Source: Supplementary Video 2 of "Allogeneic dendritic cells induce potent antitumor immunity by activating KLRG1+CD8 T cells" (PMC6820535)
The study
The authors immunise B6 mice with dendritic cells from another mouse strain (DBA/2), sort CD8 T cells from these mice by the surface marker KLRG1, and test how the KLRG1+ and KLRG1− fractions behave towards tumour cells.

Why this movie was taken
It is one of a pair of live co-culture recordings. Here KLRG1− CD8 T cells are cultured with B16 mouse melanoma cells expressing GFP; the companion Video 1 uses KLRG1+ CD8 T cells. Green is GFP in the B16 cells; the grey background appears to be a transmitted-light image. No fluorescent label is described for the T cells. Single panel, spinning disk confocal microscope, 60x oil lens, T cell to tumour cell ratio 5:1 according to the figure legend (methods: 3:1 or 5:1). The printed clock runs from 00:00 to 06:00, read as hours:minutes, over 37 frames, so about 10 min per frame. A scale bar is drawn but its length is not stated.

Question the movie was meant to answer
What happens to B16-GFP tumour cells over time when they are cultured with KLRG1− CD8 T cells?

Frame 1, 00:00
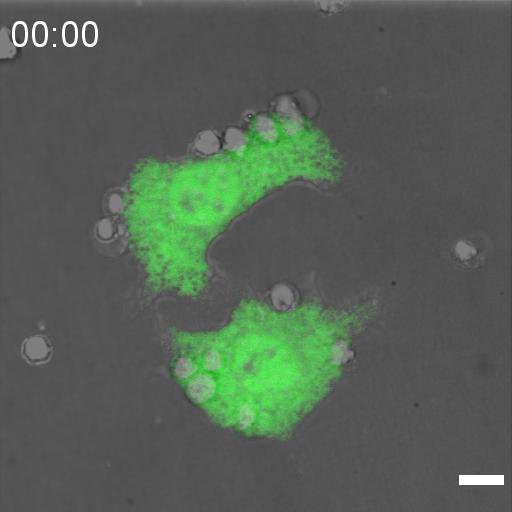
Two living B16 melanoma cells are already in contact with several small round cells, presumably the added KLRG1− CD8 T cells, but neither tumour cell shows signs of injury. Both are spread and adherent with thin margins, and they retain GFP through cytoplasm and nucleus, with dark nucleoli and fine GFP-excluding organelles. Retained GFP, a soluble protein, argues that their plasma membranes are intact.

The round cells line the upper melanoma cell's outer edge, and several lie within the lower cell's outline, where GFP is dimmer. They could be above, beneath or inside it; one optical plane cannot decide. A few others are unattached. Contact alone does not show antigen recognition, and some round bodies could be dying cells.

In general, a CD8 T cell scans peptide–MHC class I with its receptor; recognition builds a synapse into which it releases perforin and granzymes, and the target may then shrink, bleb and finally leak its contents. KLRG1 commonly marks more differentiated effectors, so this recording asks what the negative fraction does. B16 is of B6 origin, so these T cells, primed against DBA/2 dendritic cells, face a tumour sharing their own MHC type. GFP reports tumour-cell shape and integrity, not T-cell activation.

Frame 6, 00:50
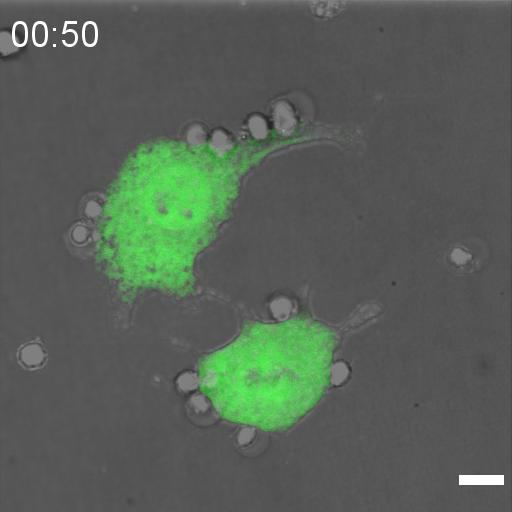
The two melanoma cells now diverge, and neither is visibly dying. The upper cell is repolarising and probably migrating: its body advances away from its broad arm, which narrows to a thin trailing tail as cytoplasm is withdrawn. Its nucleus and nucleoli stay distinct.

The lower cell pulls in its margins and becomes compact, leaving thin processes still anchored to the substrate. Its nuclear outline fades by 00:40, and by 00:50 an irregular GFP-poor band crosses its centre. Together these suggest mitotic entry, with cortical actomyosin rounding the cell, the nuclear envelope breaking down and condensed chromosomes excluding GFP. Early T-cell-induced contraction remains possible, but the cell shows no blebbing or GFP loss.

Its retreating edge exposes most of the round cells that had overlapped it, so those probably lay above or below its thin margin rather than inside. The round cells stay near the tumour margins, but unattached ones barely move either, so persistence alone does not demonstrate a synapse.

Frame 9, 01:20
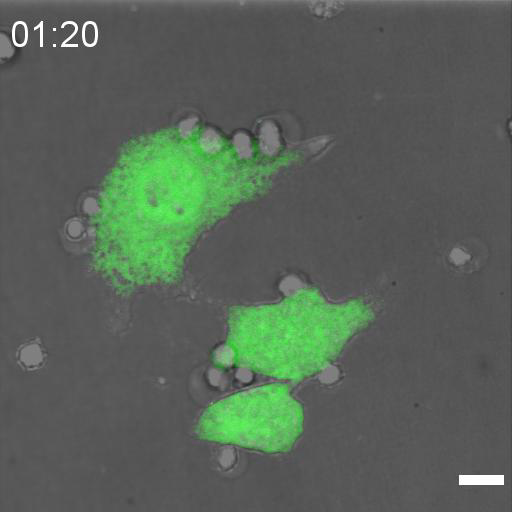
The lower melanoma cell has divided while round cells remained against it, so its earlier rounding was mitotic rather than T-cell-induced contraction. At 01:00 its chromosomes still form one irregular GFP-poor patch; by 01:10 they have separated into two parallel bars with a deep furrow between them. Anaphase and most of furrowing therefore fit within about ten minutes, as spindle forces part the chromatids and an actomyosin ring presumably pinches the cortex. By 01:20 the bars have faded, consistent with chromatin decondensing and GFP re-entering reforming nuclei. The daughters are flattening again, still touching at a narrow neck, probably the intercellular bridge. Both retain GFP.

The upper cell keeps its nucleus and GFP while its tail shortens. The round cells along that side move inward with the tumour margin, whereas unattached ones stay put, which supports real adhesion. Adhesion still does not prove a lytic synapse, and no killing is visible yet.

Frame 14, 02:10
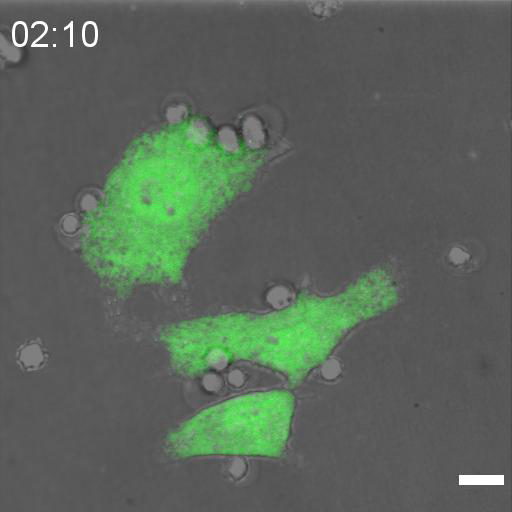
Both daughters are leaving mitosis and readhering normally, despite their round-cell contacts. The daughter nearer the upper cell spreads fastest: by 01:30 it pushes out new lamellae on opposite sides, and by 02:10 it is elongated, probably through actin assembly and new substrate adhesions. By 02:00 a brighter, smoother oval stands out in its body, probably the reformed nucleus refilled with GFP, consistent with return to interphase. A GFP-poor spot, clear from 01:40, lies at the oval's edge, so it could be a nucleolus or a perinuclear organelle. The other daughter spreads more modestly. A narrow neck still joins them, so abscission is not evident.

The advancing lamella sweeps past a nearly stationary round cell, which lies within the tumour outline by 01:30 and straddles its edge by 02:10. This supports overlap by spreading rather than entry into the tumour cell.

The upper melanoma cell keeps withdrawing its arm, carrying its attached round cells along. All three tumour cells keep GFP without blebbing, so over two hours of contact has produced no visible lysis; sublethal signalling would be invisible here.

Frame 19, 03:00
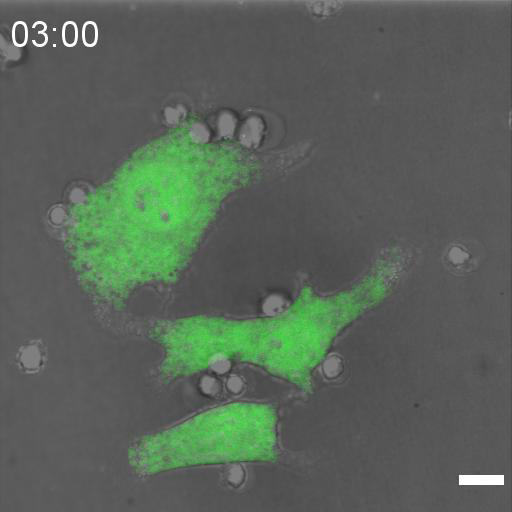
The two daughters are pulling apart by migrating, stretching the connection left by cytokinesis rather than visibly cutting it. By 02:30 their neck is a thin strand, and from 02:40 it carries no continuous GFP, but transmitted light still shows a fine beaded strand between their facing corners. This is probably a thinned intercellular bridge, perhaps mixed with retraction fibres, so abscission cannot be timed from the loss of the GFP link. From 02:50 the sister's corner is drawn into a point toward the strand, as tension would do. The smaller daughter crawls away, extending its far edge while its rear follows. Its sister stays stretched between two thin lamellae, with its bright nuclear oval and adjoining GFP-poor spot still present, consistent with interphase.

The upper melanoma cell advances on its outer flank, and the two round cells there move outward with it, whether attached or pushed. At its opposite end it extends a thin, GFP-poor process, while one round cell formerly overlapping its margin becomes exposed, again favouring overlap over internalisation.

After three hours, all three tumour cells remain motile, GFP-filled and unblebbed: contact has yet to produce visible killing.

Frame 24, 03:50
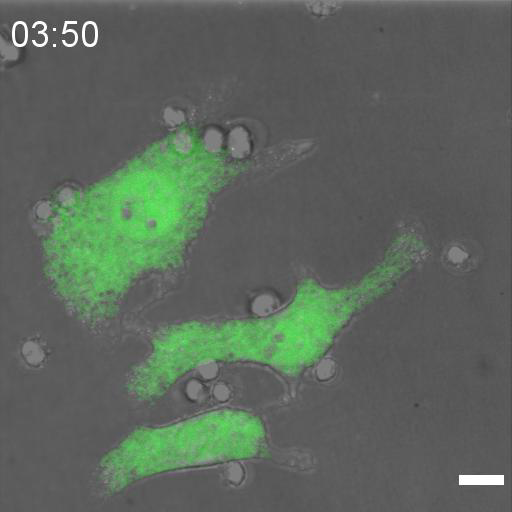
All three melanoma cells keep crawling, with no sign of lytic injury nearly four hours into contact. The upper cell's nucleus and outer flank advance together, while the thin process at its opposite end stops lengthening after 03:20 and its tip stays put. The process thus becomes a trailing tail, probably held by adhesions as actomyosin pulls cytoplasm forward. A faint GFP-poor veil, probably a thin lamella, also spreads beyond the round-cell cluster there.

The smaller daughter also extends its far edge, drawing out a GFP-poor tail behind. Its sister narrows one arm and redirects the other: from 03:20 the corner facing the upper melanoma cell recedes while the opposite corner grows. This could be contact inhibition of locomotion, but chance repolarisation would look similar. By 03:40 the sister's inner corner has drained of GFP into a narrow stalk, where the beaded strand from the smaller daughter attaches.

Several round cells travel with the tumour margins while unattached ones barely move, again supporting adhesion. One near the upper cell's tail becomes overlapped by tumour cytoplasm, yet that cell keeps its GFP, nucleus and nucleoli. Durable contact thus remains separable from visible killing.

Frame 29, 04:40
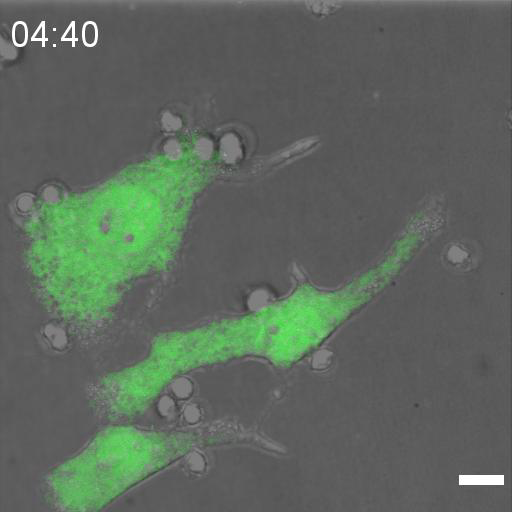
All three melanoma cells remain polarised and motile, still without lysis after more than four and a half hours. The smaller daughter changes most: from 04:20 its rear collapses into a long GFP-poor tail while its front advances, probably as actomyosin pulls cytoplasm away from old adhesions. Its sister lengthens at both ends, suggesting two competing fronts, although the tip pointing away from the other cells is GFP-poor.

As the daughters separate, the beaded strand between them is drawn into a fine thread, with one clear bead, from the sister's corner to the smaller daughter's tail. Its continuity since the GFP link faded suggests a persistent intercellular bridge with its midbody; retraction fibres with debris could look similar.

A previously unattached round cell moves toward the upper melanoma cell's front between 04:00 and 04:10, then stays at its margin. It moved against the tumour's advance, so it was not pushed; it crawled or was pulled in. Another near the upper cell's tail loses its GFP overlap, again arguing against internalisation. Contacts are thus still forming, yet every tumour cell keeps its GFP.

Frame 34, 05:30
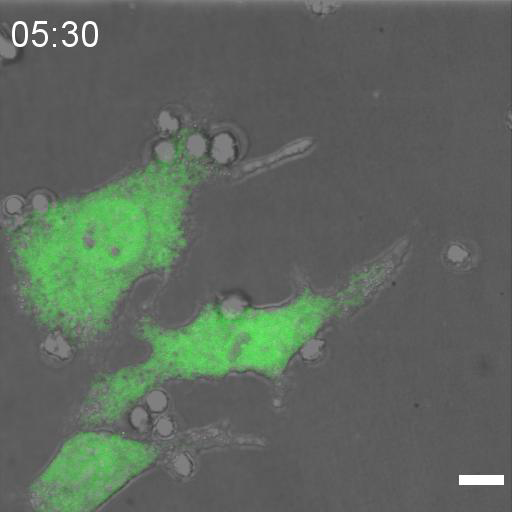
The melanoma cells keep migrating without lysis after five and a half hours. The sister daughter changes most: it drains GFP-filled cytoplasm from its longest arm, leaving a thin GFP-poor tail, while its body advances and broadens. From 05:20 it also pushes a new protrusion toward the upper melanoma cell, which weakens my contact-inhibition suggestion; its fronts probably compete.

Its GFP-poor spot is now an elongated band beside the smoother, brighter region that is probably the nucleus, which favours a perinuclear organelle over a nucleolus. The thread to the smaller daughter's tail is last clear at 04:50 and gone by 05:10, while the bead stays with the sister's corner. A bridge severed on one side of its midbody, about four hours after furrowing, would look like this, but so would a broken retraction fibre carrying debris.

The upper cell and smaller daughter move on from lingering tails. Round cells at tumour margins, including the trio between daughters, travel along while an unattached one stays put. Attachment thus persists without visible blebbing or wholesale GFP loss.

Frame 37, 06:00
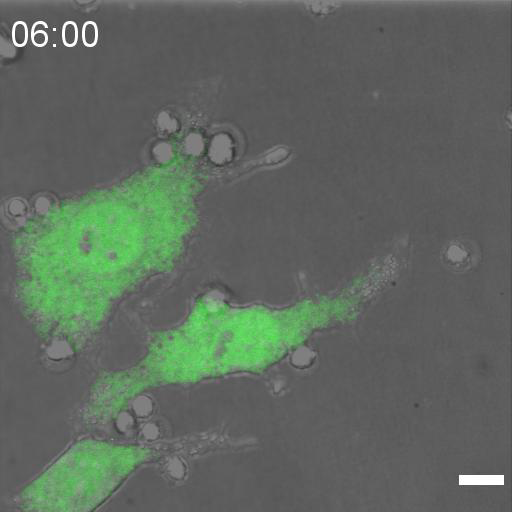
The recording ends with all three melanoma cells apparently alive, shape-shifting and holding most of their GFP, so six hours of T-cell contact produced no visible lysis, and one tumour cell divided. Mean GFP in the upper cell has drifted down by about a fifth since 00:00, probably bleaching; the smaller daughter, leaving the field, dims more, but neither collapses.

The sister daughter withdraws GFP from its protrusion toward the upper cell by 05:50, leaving fine membrane strands, so contact inhibition remains possible after all. Its body shifts toward the smaller daughter, which keeps crawling away. A round cell on its flank becomes rimmed by tumour GFP as the margin bulges around or over it, without visible damage. The bead is drawn to the cell's margin, as a midbody remnant or retraction-fibre debris might be.

The upper cell's outer flank stalls or recedes slightly, its thin tail shortens into a club, and the faint veil beyond its round-cell cluster spreads again, suggesting repolarisation.

Attached round cells, including the trio, again follow tumour margins. These KLRG1− cells presumably adhere without lethal delivery here, but three tumour cells cannot establish why, or exclude later killing.

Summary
B16 melanoma cells move by adhering to the substrate, extending lamellae and withdrawing their rear. CD8 T cells can kill such cells only if contact leads to recognition and lethal delivery, for example of perforin and granzymes. Here two tumour cells had round cells, presumably KLRG1− T cells, against them from 00:00. The upper cell drew in its broad arm and migrated, later trailing a thin tail. The lower cell rounded up by 00:50, separated its chromosomes and furrowed at 01:10, and its daughters were respreading by 01:20–02:10. They moved apart; their GFP link was gone by 02:40, but a beaded strand still joined them until 04:50 and was lost by 05:10. The smaller daughter then crawled partly out of view while its sister repeatedly remodelled its arms. Many round cells travelled with the tumour margins, and at least one new contact formed around 04:10. At 06:00 all three tumour cells retained GFP, gradually dimmed, and shape control, without visible blebbing or lysis.

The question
With KLRG1− CD8 T cells, the B16-GFP cells in this field survived six hours, kept migrating, and one divided. The movie answers clearly for these cells, but only partly for the population. Frames 00:00 and 06:00 show contact with GFP retained at both ends; 01:10–01:20 show division despite contact; 03:00 and 04:40 show continued spreading and motility. The companion KLRG1+ recording shows what lysis looks like in this assay: one tumour cell shrank by about 40% over three hours and lost its GFP between 03:20 and 03:30, and a second lost its GFP between 05:40 and 05:50, leaving granular ghosts. Nothing comparable happens here. The contrast fits weaker killing by the KLRG1− fraction, but each movie follows only two starting tumour cells, T-cell identity is inferred, and there is no tumour-only control. Nor can the movie show whether the T cells failed to recognise the tumour, recognised it without killing, or needed longer. In another system, over 90% of single T-cell contacts with antigen-bearing B16F10 cells left the target alive, and sublethal hits added up over time (PMC8410835), so survival alone does not prove non-recognition. Sublethal injury and slowed growth would also escape notice.

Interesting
First, round cells stay attached and are carried by moving tumour margins, yet seldom crawl themselves. This could be adhesion without activation, or some could be unhealthy cells. I am confident of the co-movement, not its cause. Label the T cells, add a viability dye and calcium reporter, image perforin granules, and block LFA-1 or MHC class I.

Second, a beaded strand joins the daughters from 02:40 to 04:50, then breaks, leaving the bead with one of them about four hours after furrowing. It could be a midbody on a persistent bridge: in other cells, tension from daughters pulling apart can delay ESCRT-mediated abscission (PMC9730121). Retraction-fibre debris is also plausible. The strand and its break are clear; its identity is a guess. Image tubulin, a membrane marker and CEP55 or MKLP1 through division.

Third, GFP-poor, granular zones recur at the tips and tails of the tumour cells (03:00, 04:40, 06:00). Thin cytoplasm with trapped vesicles, or membrane left on retraction fibres, could explain them. The pattern is clear, but its identity is a guess. Test with membrane and organelle markers, z-stacks, and tumour cells imaged without T cells.

